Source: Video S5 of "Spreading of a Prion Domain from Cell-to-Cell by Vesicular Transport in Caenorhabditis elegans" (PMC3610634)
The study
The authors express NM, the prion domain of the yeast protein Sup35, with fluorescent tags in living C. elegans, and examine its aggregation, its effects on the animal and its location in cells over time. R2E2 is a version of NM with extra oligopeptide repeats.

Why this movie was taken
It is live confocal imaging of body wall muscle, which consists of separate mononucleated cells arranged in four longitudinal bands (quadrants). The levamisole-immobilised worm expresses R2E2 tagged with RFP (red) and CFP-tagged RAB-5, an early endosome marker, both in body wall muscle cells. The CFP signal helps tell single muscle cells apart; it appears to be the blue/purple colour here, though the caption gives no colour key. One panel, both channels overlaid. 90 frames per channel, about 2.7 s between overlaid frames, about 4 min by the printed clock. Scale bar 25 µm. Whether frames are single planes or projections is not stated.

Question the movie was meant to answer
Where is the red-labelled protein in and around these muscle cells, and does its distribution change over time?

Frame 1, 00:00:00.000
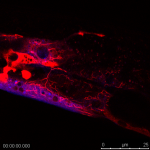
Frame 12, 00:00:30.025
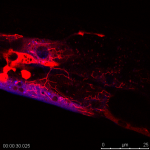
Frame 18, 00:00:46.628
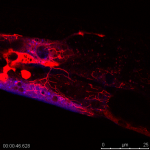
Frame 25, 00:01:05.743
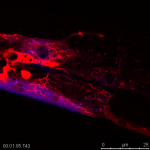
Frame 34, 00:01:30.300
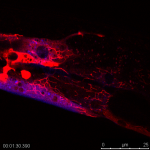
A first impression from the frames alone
Dense, vacuole-rich R2E2 masses lack evident muscle RAB-5 marker. Frames: the brightest R2E2 fills lobed bodies with one large hole and a cluster of small holes. They show no evident CFP although CFP-rich muscle lies on both sides, and their main outlines persist. Established knowledge: coelomocytes are scavenger cells in the worm body cavity, take up secreted proteins and contain many vacuoles. Inference: the masses could be R2E2 already taken up by a coelomocyte or lying in the body cavity, which would mean release happened before filming. They could equally be muscle aggregates that exclude RAB-5 and organelles, or a muscle cell that lost or weakly expresses the CFP transgene. The movie cannot decide, but the answer bears directly on where the protein ends up.

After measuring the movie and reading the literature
Bright prion masses probably belong to unlabelled muscle
In the one worm filmed, the brightest prion-protein masses carry little of the blue muscle marker, but the paper's own figure outlines them as a muscle cell, so they are probably muscle that lacks the marker rather than protein already released or taken up by a scavenger cell.

In this worm the prion domain R2E2 is made in body-wall muscle, and a blue marker, also made in muscle, helps tell the cells apart. The first reader saw that the brightest red masses carry little blue and asked whether the protein had already left muscle, perhaps into a scavenger coelomocyte. The decisive test, a membrane marker, does not exist for this movie, and everything here rests on one field in one worm.

The observation holds. All four bright bodies are lower in blue than the neighbouring muscle cell in 89 of 89 frames, by about 2-fold to 7-fold. Bright red does not hide blue, since 59 pixels are bright in both. But blue is not absent: three of the four read over 10, and a thin blue rim borders the main mass in every frame.

Release is not supported. Figure 6B projects the same field through depth. There the masses form one long red band, with dashed lines along its edges, and the caption says the outlines are single muscle cells. Another red strip in the movie has almost no blue (1.2), whereas edge muscle of similar red has 78, so the marker varies strongly from place to place. The marker is listed as an extrachromosomal array and R2E2 as integrated. Such arrays are lost from some cells (established knowledge); that this cell lost it is inference. Coelomocytes in Figure S3 show bright vacuoles in dark cytoplasm; here dark holes lie in bright material. In the one other movie opened, S4, holed lobes are continuous with muscle, but there is no blue channel.

Two results count against this reading. The blue rim may mean that the main mass lies inside the blue cell. And Figure S2A shows a lobed, holed R2E2 aggregate of comparable size in muscle, so an aggregate that excludes the marker remains a serious rival. Both readings keep the protein in muscle. The large hole looks like a nucleus in red but could be a vacuole.

The round body is the remaining lead. It is about 4-5 µm wide and joins the mass by a neck in 24 of 89 frames. The neck follows focus (r = -0.97), so it is a standing structure, not an event. Muscles are now known to shed exophers of 2-15 µm that can stay attached by a tube (PMC8339713). The body would fit, but so would a swollen muscle arm, a lobe or a spherical aggregate; no budding is filmed, and large bodies occur with RFP alone.

The finding is therefore ordinary and largely answered by the paper's own figure, with a weak lead attached.

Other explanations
1. R2E2 aggregate or compartment inside CFP-positive muscle that excludes RAB-5, about 0.27. For: CFP rim in 89/89 frames; red and CFP overlap where the mass meets the second cell; Fig S2A shows a lobed, holed aggregate of similar scale in muscle; RAB-5 and R2E2 separate in Fig 5B; large round aggregates exist (Fig 2). Against: Fig 6B shows a band far longer than the second cell's overlap and outlined separately. A mixture is possible: a CFP-poor cell full of aggregate.

2. Coelomocyte, about 0.04. For: R2E2 does reach coelomocytes (Fig 6D, S3) and muscle-driven CFP would be absent. Against: Fig S3 coelomocytes are compact cells with bright vacuoles in dark cytoplasm; here dark holes lie in a bright long band. The round body is solid red, about 4-5 µm, and on a neck.

3. Free protein in the body cavity, about 0.03. Against: sharp lobes and continuity with the outlined band. The rim argues for a cellular boundary but no membrane is labelled.

4. Display artefact, about 0.01. Against: 59 px bright in both channels.

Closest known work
Nearest: PMC3610634 (source; passages and figures opened). Same field in Fig 6B, outlined as muscle; what it leaves unsaid is the missing CFP and the bulbs.
PMC8339713 (passages opened): body-wall muscles extrude 2-15 µm exophers that can stay attached by a thin tube and differ from coelomocytes. Same tissue, size range and neck; differs in having no Sup35/R2E2, and in having time-lapse and EM. Left as new: only the possibility that R2E2 bulbs are such exophers, on one necked body in this movie.
PMC7464663 (passages opened): review of the source and of neuronal exophers; does not link muscle exophers to Sup35 in passages read.
PMC10978837 (passages opened): muscle exopher regulation; aggregates mentioned only as a prospect.
PMC10366101, PMC10023159, PMC11386954 (search abstracts only): neuronal exophers.

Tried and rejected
Blue masked by saturated red: rejected (59 co-bright px). Neck as a fusion event: rejected, follows focus (r = -0.97). Coelomocyte: unlikely on inverse contrast and band shape. Complete absence of CFP: corrected, 3 of 4 bodies read over 10 and a rim is present. Size and holes as evidence against an aggregate: withdrawn after Fig S2A. Large hole as nucleus: tested, consistent but undecided. Literature searches found no paper joining Sup35 and muscle exophers; limited search.

